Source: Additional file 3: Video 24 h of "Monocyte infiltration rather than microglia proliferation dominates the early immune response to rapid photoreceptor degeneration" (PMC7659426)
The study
The authors use Arrestin-1 knockout mice, raised in darkness, in which ordinary room light (75–200 lx) sets off degeneration of the photoreceptors. They study how resident immune cells and cells from the blood respond over the following hours and days.

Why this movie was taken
It is one of a series of in vivo recordings at different times after light onset. An anaesthetised Arr1−/− CCR2+/rfp mouse was imaged through the pupil by scanning laser ophthalmoscopy after 24 h of light. RFP is expressed from the CCR2 gene and is used to mark monocytes; it is shown in pseudocolour red. Only the fluorescence channel is shown, so vessel walls and retinal tissue are not labelled. The field contains a retinal blood vessel that was also recorded before light exposure. The printed clock runs from 0.0 to 372.4 s, about 1 s per distinct frame (the methods state 1.5 frames per second). The restricted imaging field is given as about 457–556 µm across; there is no scale bar in the frames.

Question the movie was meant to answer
24 h after light onset, where are the RFP-positive cells in this field, and how do they behave over several minutes?

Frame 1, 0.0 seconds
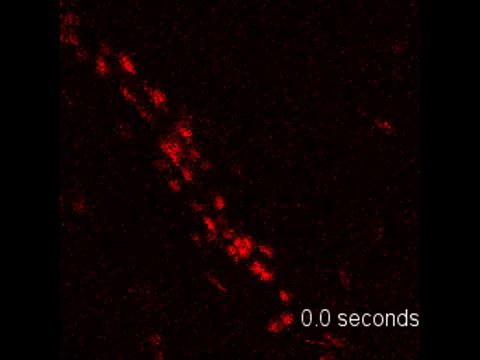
Resident microglia and blood monocytes share the job of answering retinal injury. Arrestin-1 normally shuts off light-activated rhodopsin; without it, room light keeps phototransduction running and the photoreceptors degenerate. In other inflamed tissues, CCL2 draws CCR2-bearing monocytes, which slow on activated endothelium, roll, arrest, crawl and may cross the wall. Here RFP reports CCR2 gene expression, so it marks probable monocytes, though some activated T cells and NK cells also use this gene. The recording asks where these cells are at 24 h and whether they flow, crawl or stay put.

At this moment dozens of RFP-positive cells, single and in clumps, are gathered along one oblique band, roughly 50–70 µm across, while the surrounding retina holds only a few scattered ones. Upstream or downstream cannot be told, but the two roughly parallel files in part of the band suggest cells along both sides of the recorded vessel. Freely flowing cells would cross the field too fast to keep such compact outlines, so most are probably slowed, attached or already just outside the wall. The unlabelled wall leaves these options open. A few thin, elongated cells away from the band may lie in or along smaller vessels. Movement must come from later frames.

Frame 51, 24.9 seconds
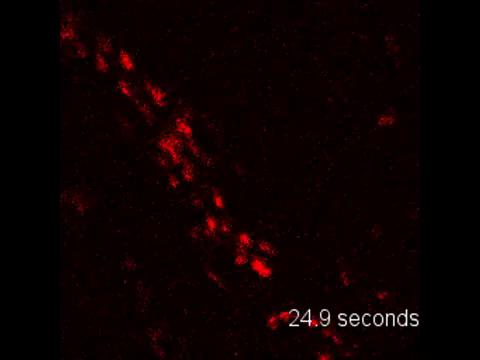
Two populations now separate along the vessel: a majority held in place and a minority moving past them. Most RFP-positive cells, including the pair in the lower third, the dense upper cluster, the thin cell beside the band and the isolated cell far from it, keep their positions for 25 s. That supports firm arrest or a perivascular site; stillness alone cannot tell these apart.

Among them, cells come and go within seconds. The large clump just above the stationary pair loses members by 3.7 s, when an extra cell appears below the pair; it is gone by 8.1 s, when another stands beside the lone cell farther along. The lone cell's site is empty by 21.2 s. If these sightings are one cell, it covered very roughly 5–20 µm/s, as expected for rolling and far below free flow, but identity and direction remain uncertain. Brief attachment and release, probably through selectins and integrins, would explain this turnover. No cell visibly leaves the band for the surrounding retina.

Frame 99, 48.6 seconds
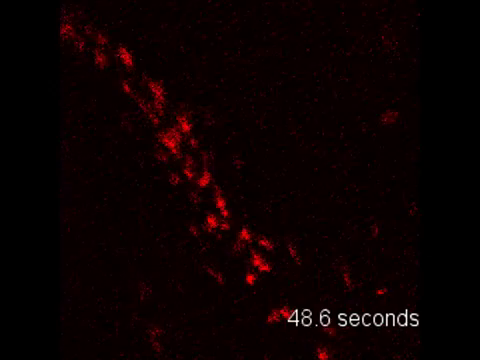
The vessel keeps most of its RFP-positive cells anchored while others travel past them along the same route. The dense upper cluster, the stationary pair and the thin cell beside the band hold their places for a second 24 s, so their attachment outlasts the brief stops of the mobile cells.

A cell sits just above the pair at 24.9 s and is gone by 28.6 s. Another occupies that site at 44.8 s; by 48.6 s it is empty and a similar cell lies just beyond the pair. If this is one cell, it covered roughly 40 µm at about 10 µm/s, which fits rolling on selectins. The same order of sightings occurred in the first seconds, making net travel from the dense cluster toward the sparser end likely. Another cell has also newly appeared just beyond the cluster.

Rolling would place the mobile cells inside the lumen, probably of a venule, where leukocytes mostly roll in other tissues. The anchored cells could still be on either side of the wall; none is seen crossing it.

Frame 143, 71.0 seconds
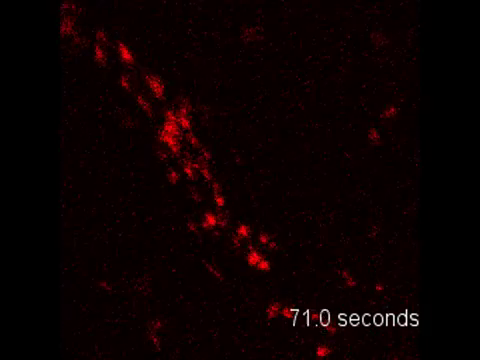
The vessel keeps feeding RFP-positive cells along the same path, which strengthens the case for slow travel from the dense cluster toward the sparser end. The cell just beyond the anchored pair at 48.6 s probably reappears roughly 30 µm farther on at 51.7 s, again about 10 µm/s, and is gone by 56.0 s. The sequence then recurs: a cell flanks the pair at 59.8 s, one lies beyond it at 63.5 s, and extra cells join the next anchored group at 67.9 s, then leave by 71.0 s.

Such repeated passages fit rolling inside the lumen, with selectin bonds forming and breaking under flow. Passing cells merge briefly with anchored ones, so adherent cells may help capture others, though simple overlap would look the same. Around this traffic, the pair and most other anchored cells hold for about 70 s, favouring firm arrest or a perivascular position. A few cells away from the band appear or vanish within seconds, probably in smaller vessels rather than migrating through tissue.

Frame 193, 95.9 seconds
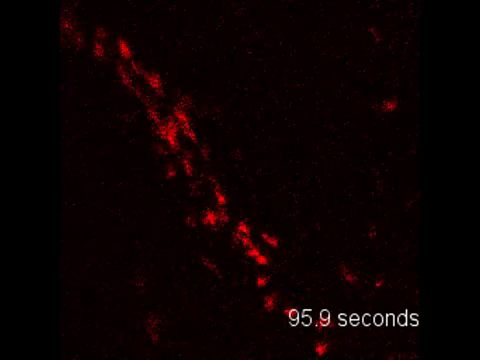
The vessel still holds its anchored RFP-positive cells while mobile ones pass, and the passing cells now appear spread across its width. At 73.5 s two extra cells flank the pair, at 74.7 s they lie abreast just beyond it, about 25 µm apart, and by 77.2 s they are near the next anchored cell; both are gone by 79.7 s. They kept company at roughly 11–14 µm/s toward the sparser end. A vessel with room for separate tracks is probably a venule or vein rather than a capillary; in inflamed mouse retina leukocytes roll along the major veins but not the arteries (PMC2569143).

Upstream, a bright cell or small group leaves the stretch just past the dense cluster at about 80 s and reaches the midway cells by about 87 s, near 9 µm/s, then slows to about 5 µm/s beside them. Adhesion or crowding there probably brakes it. The dense cluster keeps its overall signal, with only brief fluctuations, and the pair persists for about 96 s. Away from the band, one cell stays while its neighbour vanishes by 74.7 s, too abruptly for migration through tissue. No cell visibly leaves the vessel for the retina.

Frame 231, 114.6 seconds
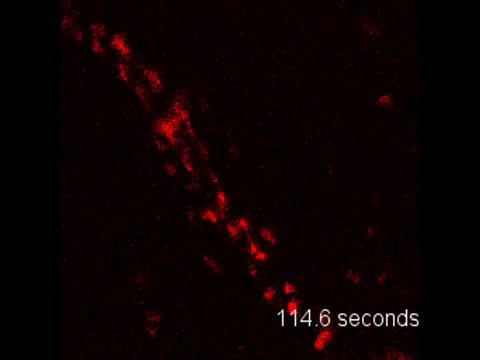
The mobile RFP-positive cells probably stop and restart as they travel past the anchored ones. The cell just beyond the pair at 95.9 s is gone by 98.4 s, when the next anchored cell is briefly broader; if they met there, the traveller covered about 30 µm at roughly 13 µm/s. A compact cell then lies just before the pair at 105.9 s and nearly the same place at 107.7 s, but that site has changed by 111.5 s, when a similar cell lies beside the pair. That sequence would fit a pause of about 2 s and then renewed rolling, as adhesive bonds hold and fail under flow. By 114.6 s two more cells appear farther along, though their paths cannot be matched.

Another traveller shows the braking more clearly: it runs from the dense cluster to the midway cells at about 12 µm/s between 98 and 107 s, then advances at only about 4 µm/s beside them. The pair has now held for nearly 115 s, and the dense cluster keeps a steady overall signal. A thin strand repeatedly links the pair to its neighbour, perhaps a cell stretched along the wall. A cell off the band appears only at 101.5 s, again suggesting small-vessel transit.

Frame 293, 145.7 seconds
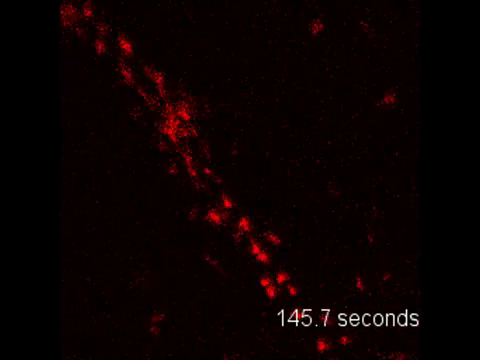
Two modes of RFP-positive cell transport now show in one field: slow travel in the main vessel and what is probably much faster passage through a small one. At 119.6 s, a thin curved trace of roughly 150 µm appears away from the band and is absent at the next view. Most likely one cell was swept along a capillary during a single scan, at over 100 µm/s, although a line of cells could look the same. At 145.7 s a compact cell lies on that course, probably in the same vessel.

In the main vessel one cell can be followed almost continuously from just past the dense cluster at about 125 s, through the midway cells and past the pair, to the next anchored cells at 145.7 s: roughly 220 µm at about 10 µm/s, as rolling predicts.

A far slower pace also separates some cells from the truly still ones. The thin cell beside the band and cells at the upper end of the band have kept their spacing since the start, while the upper midway cell has advanced about 28 µm and a dim cell off the band about 30 µm along a curved path, some 12–13 µm/min. In other microvessels monocytes crawl near 12 µm/min (PMC5742122), so these are probably crawling rather than anchored. No exit into the retina is visible.

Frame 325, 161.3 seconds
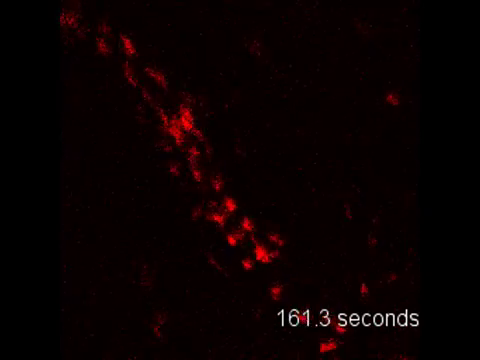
Some RFP-positive cells that look firmly attached are held only temporarily. Beyond the pair, two neighbours about 30 µm apart remain from 145.7 to 155.7 s while the two extra cells beside them leave. One of these neighbours, in place since about 113 s, slips roughly 10 µm downstream over its last several seconds and is gone by 159.4 s; the other remains at 161.3 s. Its adhesion most likely failed under flow, because the slip follows the path of the rolling cells, crossing the wall normally takes minutes and no cell appears in adjacent retina. That places this cell inside the lumen, probably, though not the longer-held cells.

Rolling traffic continues around them. A cell flanking the pair at 159.4 s probably lies about 20 µm farther on at 161.3 s, again near 10 µm/s toward the sparser end, with another now behind it. The pair has held for 161 s.

Off the band, the compact cell seen at 145.7 s is not stopped: a similar, slightly elongated cell lies about 70 µm farther along the same curved course at 146.3 s and is gone by 147.6 s. If it is one cell, it passed through the capillary at roughly 110 µm/s, about ten times the rolling pace. The distant isolated cell stays near its place.

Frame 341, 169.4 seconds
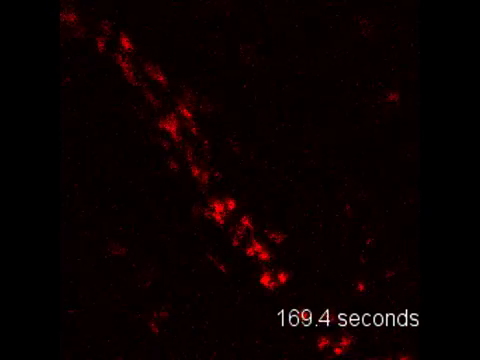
The vessel keeps delivering RFP-positive cells past its anchored ones, and adhesion probably sets the pace. A cell lies between the dense cluster and the two anchored cells midway along the band at 165.6 s, and in nearly the same place at 167.5 s. By 169.4 s that spot is dim and an extra cell sits against the anchored two, about 25 µm on. If it is one cell, it paused about 2 s, then moved near 13 µm/s; a second arrival at the same spot would look alike.

Farther along, two cells come abreast of a lone anchored cell at 163.1 s, are gone by 165.6 s, and another such couple is there at 169.4 s. Extra cells also join an anchored cell at the sparse end. Repeated use of these sites suggests stickier endothelium, or capture by adherent cells.

The cluster thins into two files about 20 µm apart, probably cells along opposite walls. The thin cell beside the band and the distant isolated cell stay put, and no cell visibly enters the retina.

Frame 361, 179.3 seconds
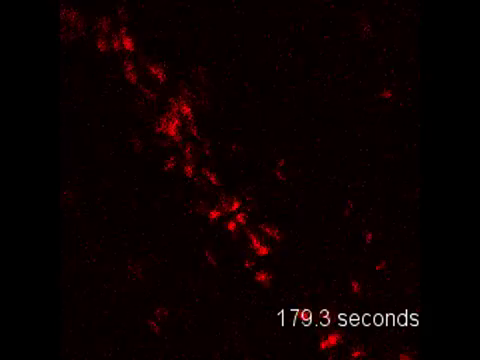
The vessel's adhesive sites are again passing cells along while keeping their residents. Of the two RFP-positive cells beside the lone anchored cell beyond the pair at 169.4 s, one probably lies about 30 µm farther on at 173.1 s, and only the anchored cell remains at 174.4 s. Upstream, a bright cell holds between the two midway cells and the pair from 173.1 to 174.4 s. By 175.6 s another, or the same one, flanks the pair, and by 177.5 s the anchored cell beyond is broader and brighter. If a traveller reached it, it covered roughly 35 µm at 15–20 µm/s, still compatible with rolling, although a brief eye movement around 177–179 s distorts these views.

Away from the band, cells appear on both sides at 177.5 s; one side still holds signal at 179.3 s, the other does not. Several dim cells far from the band are long-lasting, but they are not plugged in place: measured against the still thin cell beside the band, two of them have moved about 43 and 53 µm since the start, along curved paths at roughly 15–18 µm/min. They may be crawling along small vessels or already in tissue; no exit is seen. The pair has held for 179 s.

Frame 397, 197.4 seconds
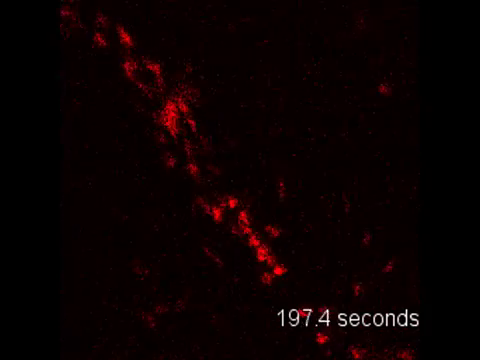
The vessel carries a small convoy of RFP-positive cells past its anchored ones, the clearest support so far for travel toward the sparser end. Extra cells crowd the two midway cells at 185.6–188.1 s, fill the gap before the pair by 191.2 s, join the pair by 194.3 s and lie beside the lone cell beyond it at 197.4 s. If this is one advancing group, it moved at roughly 8–13 µm/s, as rolling predicts. Bunching probably arises where adherent cells narrow the lumen or slow followers. The cell just before the pair, present since the start, holds its place while the convoy passes, so its attachment is long-lasting.

Off the band, the thin cell first seen at 177.5 s shifts about 25–30 µm parallel to its long axis, near 1.5 µm/s. That is too fast for typical tissue migration and suggests a deformed cell squeezing along a capillary, a pace between crawling and rapid passage. No cell visibly exits the main vessel.

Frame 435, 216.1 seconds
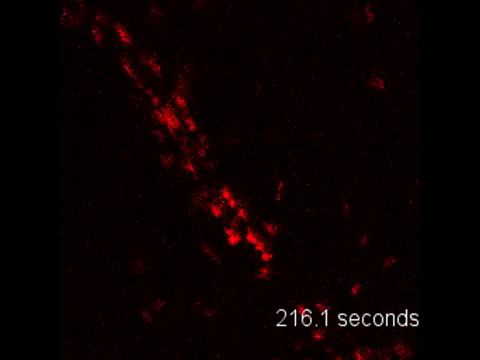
The vessel runs two rolling speeds side by side, probably set by how well each cell's adhesive bonds hold. The convoy clears first: by 200.5 s the cell beyond the pair is gone and extra cells lie at the sparse end, about 60 µm on, near 20 µm/s if it is among them. Behind it, RFP-positive cells string into a tight file along one side of the vessel, reaching the midway cells by 207.4 s. Its trailing cell seems to creep only about 15–20 µm between 209.2 and 216.1 s, near 3 µm/s, as slow rolling or queueing behind arrested cells predicts; successive cells could mimic this. Meanwhile two cells flank the lone cell at 209.2 s and leave by 213.0 s, and a bright doublet sits on the opposite side by 216.1 s.

The cell just before the pair remains, supporting its longer arrest. Off the band, a cell brightens at 207.4 s, then holds about 35 µm away from 209.2 s on, probably lodged in a small vessel. No exit is visible.

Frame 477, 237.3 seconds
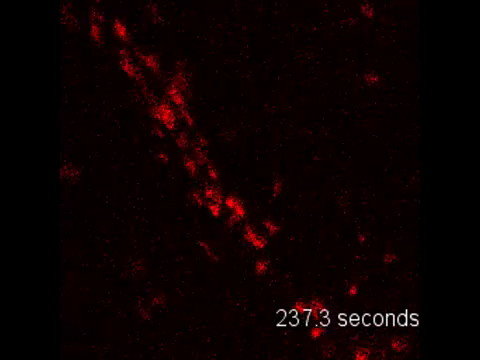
The vessel now gives the firmest evidence that RFP-positive cells roll past their arrested neighbours. The bright doublet opposite the pair at 216.1 s keeps its compact form and its side of the vessel: it lies about 30 µm farther on at 219.2 s and is probably the bright group just beyond the lone anchored cell at 222.9 s, giving roughly 10–13 µm/s toward the sparser end. A similar cell takes the same track, from beside the pair at 227.3 s to the lone cell at 230.4 s and probably beyond it by 232.9 s. Cells that share a pace and path, without stopping at resident cells, fit rolling on one strip of wall.

The tight file has loosened, so its queue was temporary. Upstream of the midway cells, two travellers brake at about 222 s and then creep at only about 1 µm/s through 237.3 s, as if passing from rolling toward arrest. The pair and the thin cell off the band hold, but the lone cell does not: since about 96 s it has moved some 25 µm toward the pair, near 11 µm/min and opposite to the rolling cells. Flow could not carry it that way, so it is probably crawling actively. Far from the band, a diffuse cell appears by 230.4 s and stays, perhaps lodged in a capillary. No exit is visible.

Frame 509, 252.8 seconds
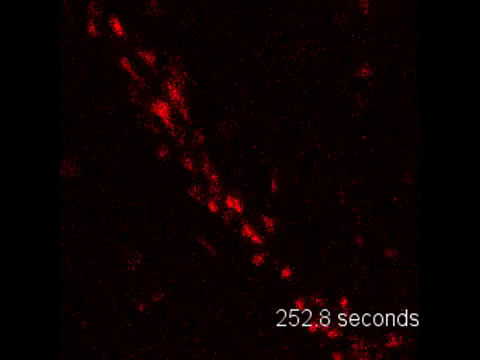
The vessel carries RFP-positive cells at two very different speeds: slow rolling and, probably, free flow. At 246.0 s a thin streak lies beside the lone cell, and at 247.2 s a longer one, about 35–40 µm, lies just beyond it; both are gone in the next view. They tilt well away from the vessel's axis, and a similar streak at 242.9 s near the sparse end shares that tilt. A cell moving with the blood is caught in only a few lines of the scan and would be drawn as such a slanted streak, probably far faster than 100 µm/s, although a small vessel crossing here could do the same. A curved trace at 239.1 s lies to the side of the sparse end. If the streaks are in the main lumen, arrested cells have not plugged it and blood still flows past them.

Rolling continues too. An extra cell flanks the pair at 247.2 s, one fills the gap before the lone cell at 250.9 s, and a compact cell lies beyond it at 252.8 s. If these are one cell, it moved at roughly 12 and then 25 µm/s, perhaps as its bonds loosened. The pair holds, and no exit into the retina is visible.

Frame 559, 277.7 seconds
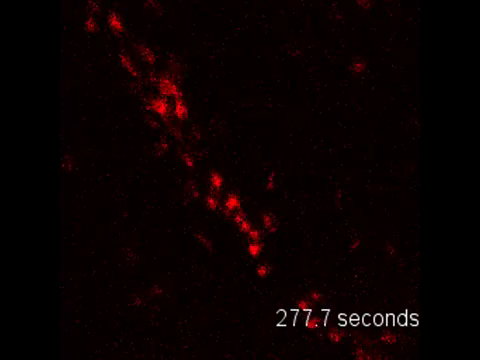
The vessel passes its RFP-positive cells along in bursts: a lull in traffic beyond the pair is followed by a new convoy. The compact cell beyond the lone cell is gone by 257.2 s, and only residents occupy that stretch in the sampled views through 269.0 s. Upstream, extra cells gather between the dense cluster and the midway cells at 265.3–269.0 s. By 274.0 s one midway cell looks larger and brighter, and a second cell sits beside the lone cell. By 277.7 s cells form a nearly continuous file from the midway cells to the lone cell, with another about 30 µm beyond it. If that last one was the lone cell's companion, it travelled near 8 µm/s, again compatible with rolling toward the sparser end.

The lull probably reflects uneven release from the crowded upstream stretch, although fluctuating arrival in the blood could do the same. Beneath this traffic the residents are slowly rearranging. The upper midway cell, crawling with the flow at about 15 µm/min, has closed onto the cell just before the pair, while the lone cell, crawling against it, now lies only about 20 µm from the pair. The pair itself and the thin cell beside the band stay put. No cell visibly enters the retina.

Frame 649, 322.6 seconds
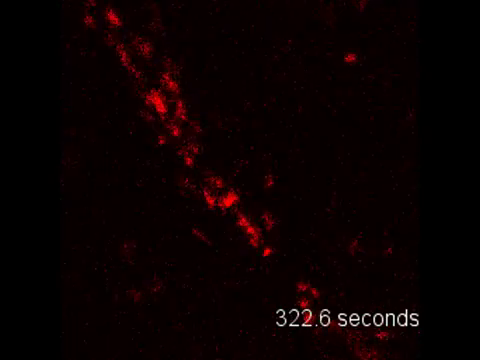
The vessel keeps turning over its RFP-positive traffic with no net build-up or clearance, while its residents draw together. The midway cells and the pair stay occupied, and the lone cell has crawled up against the pair, so that by about 300 s the two sites form one elongated group. Just past it, cells come and go: that stretch is empty at 285.2 s and refilled by 292.7 s, and successive different cells pass between 300.8 and 307.6 s rather than one that stays.

A loose group between the dense cluster and the midway cells at 300.8 s advances about 7–8 µm/s and reaches them by about 312 s; cells behind it slow to below 1 µm/s by about 320 s. Past the pair, one cell moves at only about 3 µm/s from 313 to 322 s. Such unequal speeds along one wall fit adhesive rolling, with queueing near residents.

The thin cell beside the band remains still. The distant isolated cell moves about 10 µm over these 45 s, some 12 µm/min, as a crawling cell would. No cell visibly enters the retina. At 24 h, adhesion at the vessel still appears to dominate here.

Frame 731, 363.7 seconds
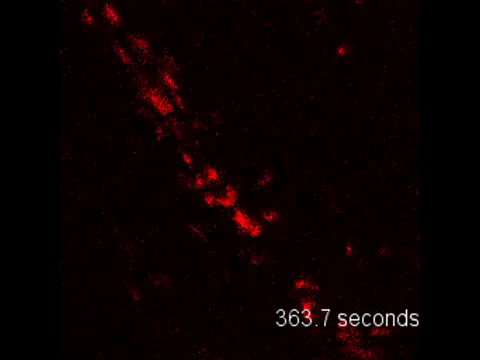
The vessel's two populations persist: resident RFP-positive cells remain while new arrivals pass. The pair, the midway group and the cells flanking them off the band stay occupied for another 41 s, probably by firm arrest or a perivascular site. Beyond the pair, the cell seen at 322.6 s rolls on at about 8 µm/s and has left the stretch by about 327 s; the one there at 330.0 s is another. Others occupy it at 342.5 and 350.6 s. The last runs clear at about 15 µm/s, leaving the stretch empty by 356.8 s. Cells therefore gain speed once past the crowded residents.

The former lone cell is now part of the elongated group at the pair, and travellers that touch this group keep changing its outline. The distant isolated cell shifts about 9 µm gradually, beyond the field's general drift, at roughly 13 µm/min; together with its earlier steady movement this is best explained by slow crawling, probably in a small vessel. No cell visibly crosses the main vessel's wall.

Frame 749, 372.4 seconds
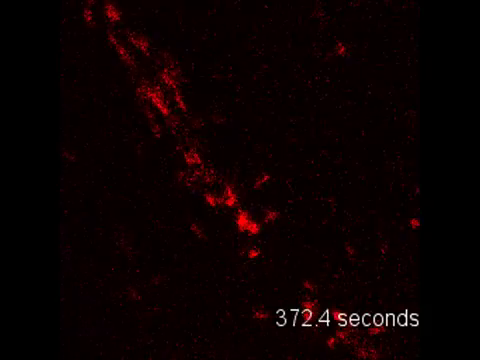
The vessel ends the recording as it began, passing RFP-positive cells along while holding others, so its adhesive sites still turn over without visible build-up or clearance. Two or three cells just upstream of the midway group at 363.7 s merge with it by 366.8 s and leave only its usual members by 368.6 s. Signal then bridges this group to the pair at 369.9 s, and a compact cell lies beyond the pair at 372.4 s. Their approach, near 10 µm/s, fits rolling; the last step would need more than 20 µm/s, so it may be another cell. Behind them, a new file forms from the dense cluster.

The pair, midway residents, flanking thin cells and distant isolated cell remain; nine seconds is too short to show whether the slow crawlers have stopped. Over six minutes, cells concentrate at the vessel, and no crossing into the retina is visible. Brief rolling, longer arrest and slow crawling best explain the traffic, though some stationary cells could already be perivascular.

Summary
Twenty-four hours after light onset, the retina of this mouse held RFP-positive cells, probably monocytes, mainly along one vessel. They moved at four paces. The dense cluster, the pair and the thin cell beside the band stayed within a few to about 13 µm for 372 s, probably by integrin-mediated arrest or from a perivascular site. Others rolled past them toward the sparser end at about 6–14 µm/s, slower near the midway cells and faster past the pair; the clearest passages were one cell followed for about 220 µm (125–146 s), a convoy (185.6–197.4 s) and a doublet (216.1–222.9 s). Traffic came in bursts, with a lull around 257–269 s. A third group crawled at about 7–18 µm/min: the midway cells with the flow, the lone cell against it until it joined the pair by about 300 s, and several cells off the band along curved paths. Lastly, a capillary trace at 119.6 s, a cell on the same course at 145.7–146.3 s and streaks such as that at 247.2 s show much faster transport. Total signal along the band stayed level.

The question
Largely answered. RFP-positive cells concentrate along the vessel's course, with few scattered in the surrounding field (0.0, 95.9, 179.3, 252.8 and 372.4 s); the recording made before light shows only fleeting flashes. Holding, rolling and crawling are all well supported, because tracks persist after eye drift is removed. Rolling as a mechanism remains an inference, although in inflamed mouse retina leukocytes do roll along the major veins and not the arteries (PMC2569143). Because the wall is unlabelled, the movie cannot tell luminal cells from perivascular ones. No crossing was seen, but six minutes in one plane cannot exclude it. RFP alone does not prove monocyte identity.

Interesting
First, the lone cell moved about 11 µm/min against the rolling cells from about 72 to 270 s. Flow cannot drive that, so it is probably crawling. Patrolling monocytes crawl near 12 µm/min in microvessels, with or against flow, but they are mainly CCR2-negative, and T cells also crawl upstream (PMC5742122). Confidence is high for the motion and low for the cell type. Labelling Ly6C and CD3, then blocking LFA-1, would test this.

Second, travellers slowed or bunched at the midway cells and sped up past the pair, for example at 98–115 s and from 222 s. Local endothelial activation, capture by adherent cells or a narrowed lumen could cause this. Confidence is high for the pattern and low for the cause. Staining the same vessel for VCAM-1, ICAM-1 and P-selectin, and blocking each, would separate these explanations.

Third, off-band cells crawled in different directions, some covering 50–95 µm (the isolated cell about 45 µm between 179.3 and 372.4 s). They may be searching capillaries or already in tissue on the way to the photoreceptors. Confidence is high for the motion and low for the compartment. A plasma dye and depth-resolved imaging would place them.

